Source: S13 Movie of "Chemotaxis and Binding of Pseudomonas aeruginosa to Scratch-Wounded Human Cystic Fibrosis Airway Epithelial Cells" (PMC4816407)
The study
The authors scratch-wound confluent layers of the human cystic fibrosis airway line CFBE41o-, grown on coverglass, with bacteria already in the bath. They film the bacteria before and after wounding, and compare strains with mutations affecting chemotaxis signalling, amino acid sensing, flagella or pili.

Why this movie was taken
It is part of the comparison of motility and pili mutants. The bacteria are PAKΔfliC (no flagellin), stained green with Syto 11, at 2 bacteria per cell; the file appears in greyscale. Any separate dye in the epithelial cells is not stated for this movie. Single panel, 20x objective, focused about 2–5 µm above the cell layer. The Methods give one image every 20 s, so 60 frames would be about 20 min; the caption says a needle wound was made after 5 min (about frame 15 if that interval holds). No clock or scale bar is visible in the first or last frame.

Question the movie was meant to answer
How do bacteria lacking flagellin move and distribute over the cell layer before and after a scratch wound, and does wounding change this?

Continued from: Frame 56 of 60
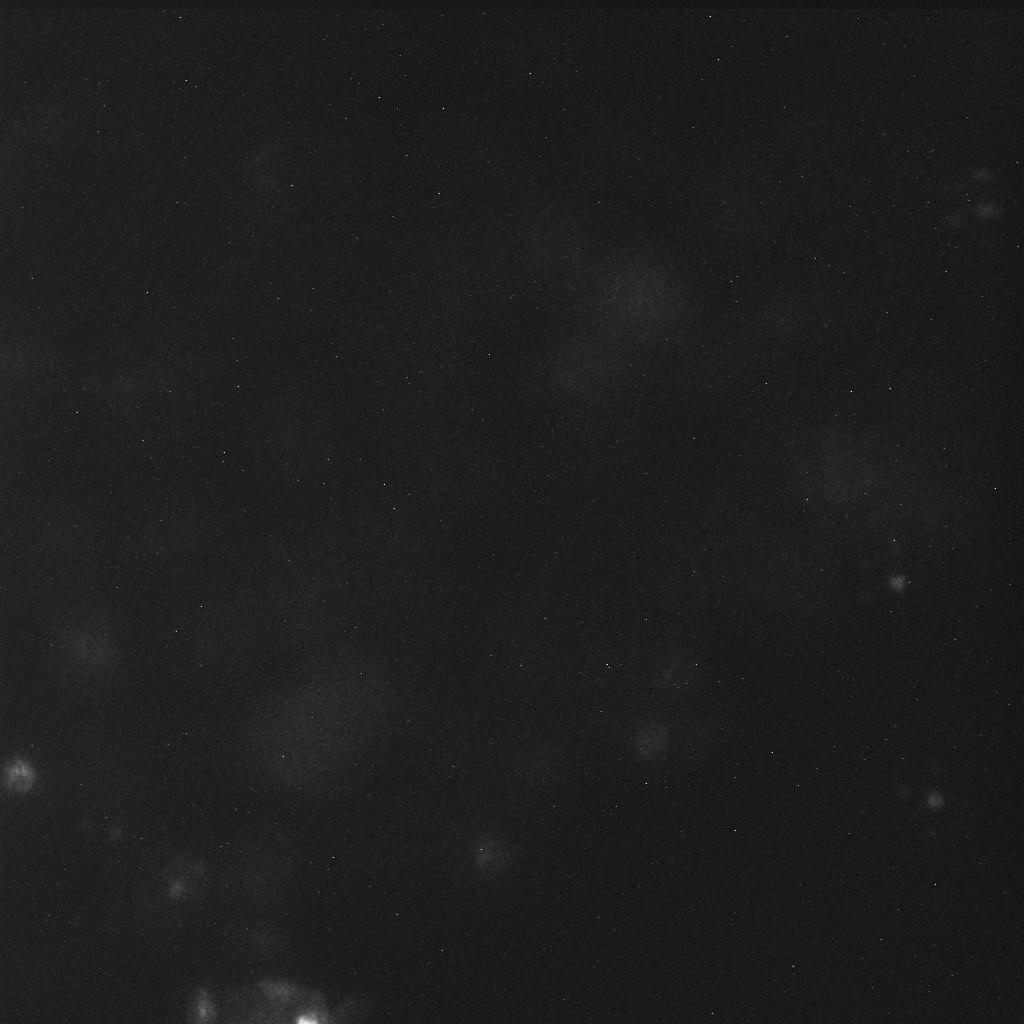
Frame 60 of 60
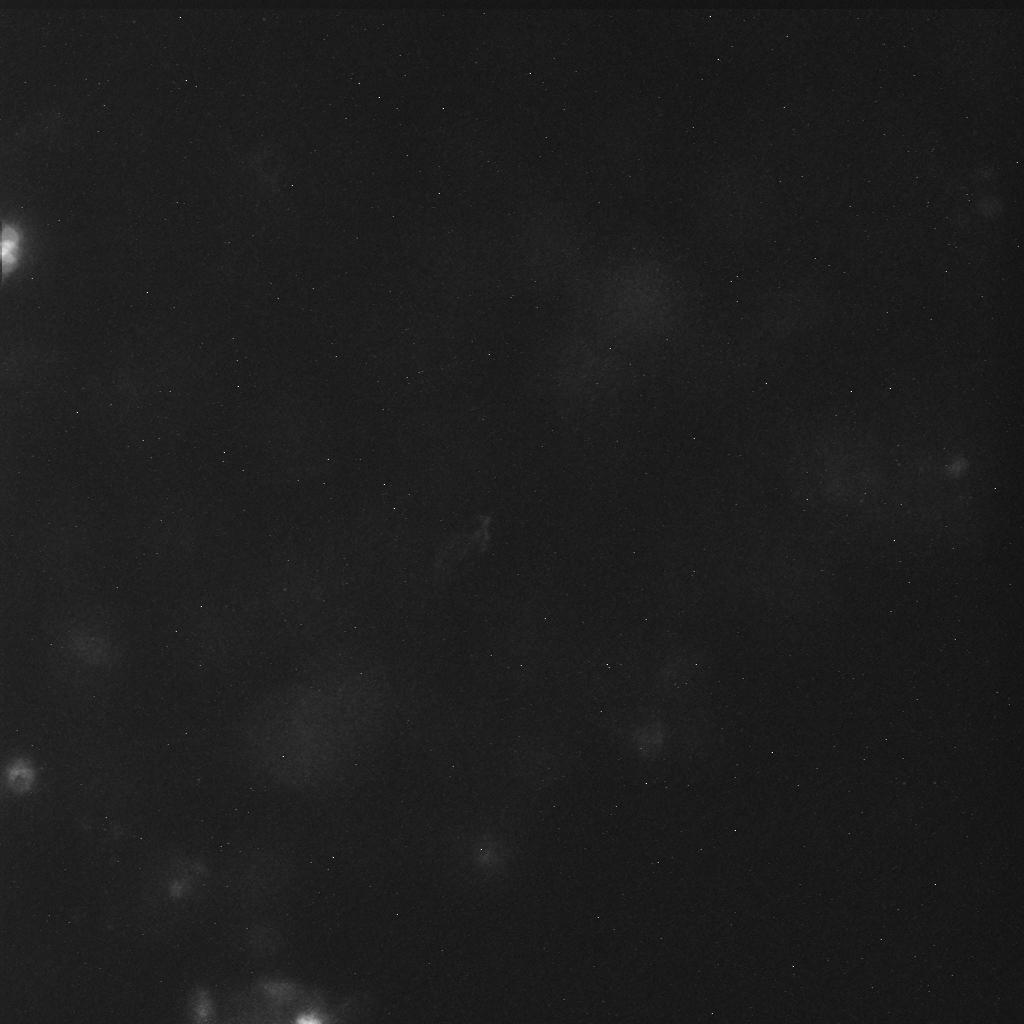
By the end of the movie, PAKΔfliC still move like passive cargo in layered flow past the injured epithelium. One bacterium-sized particle emerges beyond the torn clump, sharpens and is carried away at about three to four nuclear widths per interval. It then dissolves into an elongated, patterned blur while taking its longest step, which suggests rising into faster fluid. A second bright particle covers more than three widths before vanishing, while two slow ones keep to about one or less on a similar heading.

The multi-spotted particle keeps its place but dims and blurs, which favours attachment over drifting in still fluid; pili remain a guess. Near the mottled body beside the torn clump, the faint doubled spots that probably mark two bacteria attached since before wounding are also still there. A large, bright, lobed body appears at the upstream edge in the last frame, probably detached epithelial cells or debris carried in.

The clump and nuclei stay put, the stripped sector stays bare, and no bacteria visibly gather in it or along its margin. Wounding therefore produced no detectable directed movement here, although dim bacteria on the out-of-focus cell surfaces could be missed.

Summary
Confluent cystic fibrosis airway cells lie beneath PAKΔfliC, which lacks flagellin and so has no filament for swimming. At the start, about twenty Syto 11-stained spots, most likely bacteria, are scattered without a gathering point. By frame 9 (about 2.7 min at 20 s per frame), some are stationary, probably attached, while others drift on a shared heading past fixed epithelial nuclei.

At frame 17 (about 5.3 min) the needle strips cells from one corner of the field, leaving a bare sector bordered by a clump of torn cells and, within about a minute, by brightening nuclei. The surviving layer blurs as focus or layer height changes. Flow surges and turns by about 50 degrees (frames 17–19), slows through frames 20–25, and is back on its old heading by frames 29–36, continuing to frame 60 (about 19.7 min). Bodies share a heading but differ in speed, one overtakes another, and some tumble. Layered flow explains this best: fluid moves more slowly near the cells. Fewer bacteria are in focus after wounding, which need not mean fewer are present. None visibly gather at the clump, the margin or the bare sector.

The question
The movie largely answers this. Before wounding, PAKΔfliC are either stationary or drift passively (frames 1–16). Afterward they still move like cargo, on tracks that can be followed from frame to frame (frames 17–27 and 29–60). Apart from the brief surge, nothing turns toward the damage, and one particle passes beside injured margin nuclei without stopping (frame 37). The contrast with the paper's comparison movies is strong: PAK-GFP (S12) and PAKΔpilA (S14), which keep their flagella, appear as motion streaks in many directions, and after wounding the spots in view rise about tenfold and several-fold, with dense clusters. Gathering therefore seems to need the flagellum and not pili.

Wounding does not detach every bacterium: spots probably marking two attached before it stay in place through frame 60. Whether it changes attachment overall, or lastingly changes speed, is unresolved, because the focal change at frame 17 hides other attached bacteria and may sample faster fluid. Dim bacteria or slow pilus-driven crawling on the out-of-focus cells could be missed.

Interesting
1. Nuclei along the wound margin brighten between frames 17 and 21 while older stained nuclei hold steady. Syto 11 may be entering cells with torn membranes, or these cells may be moving into focus. Confidence is moderate to low. A membrane-integrity dye with Z-stacks would separate these.

2. Most stationary bacteria lose Syto 11 signal while epithelial bodies keep theirs, yet two near one mottled body keep most of it (frames 1–9). Bleaching alone should be more even, so leakage, dye transfer or differences between cells may contribute. The uneven fading is fairly certain, its cause is not. Varying illumination and using bacteria expressing a fluorescent protein would separate these.

3. One multi-spotted particle, far from the clump, arrives in frame 50, moves slightly with the flow, then keeps its place to frame 60. It may be a bacterium captured from flow. In other airway epithelium, pili mediate binding at the apical surface and flagella bind the basolateral side (PMC3320588), so capture without flagella is plausible. Its identity is uncertain. Z-stacks, controlled flow and a ΔfliC strain also lacking pili would test this.

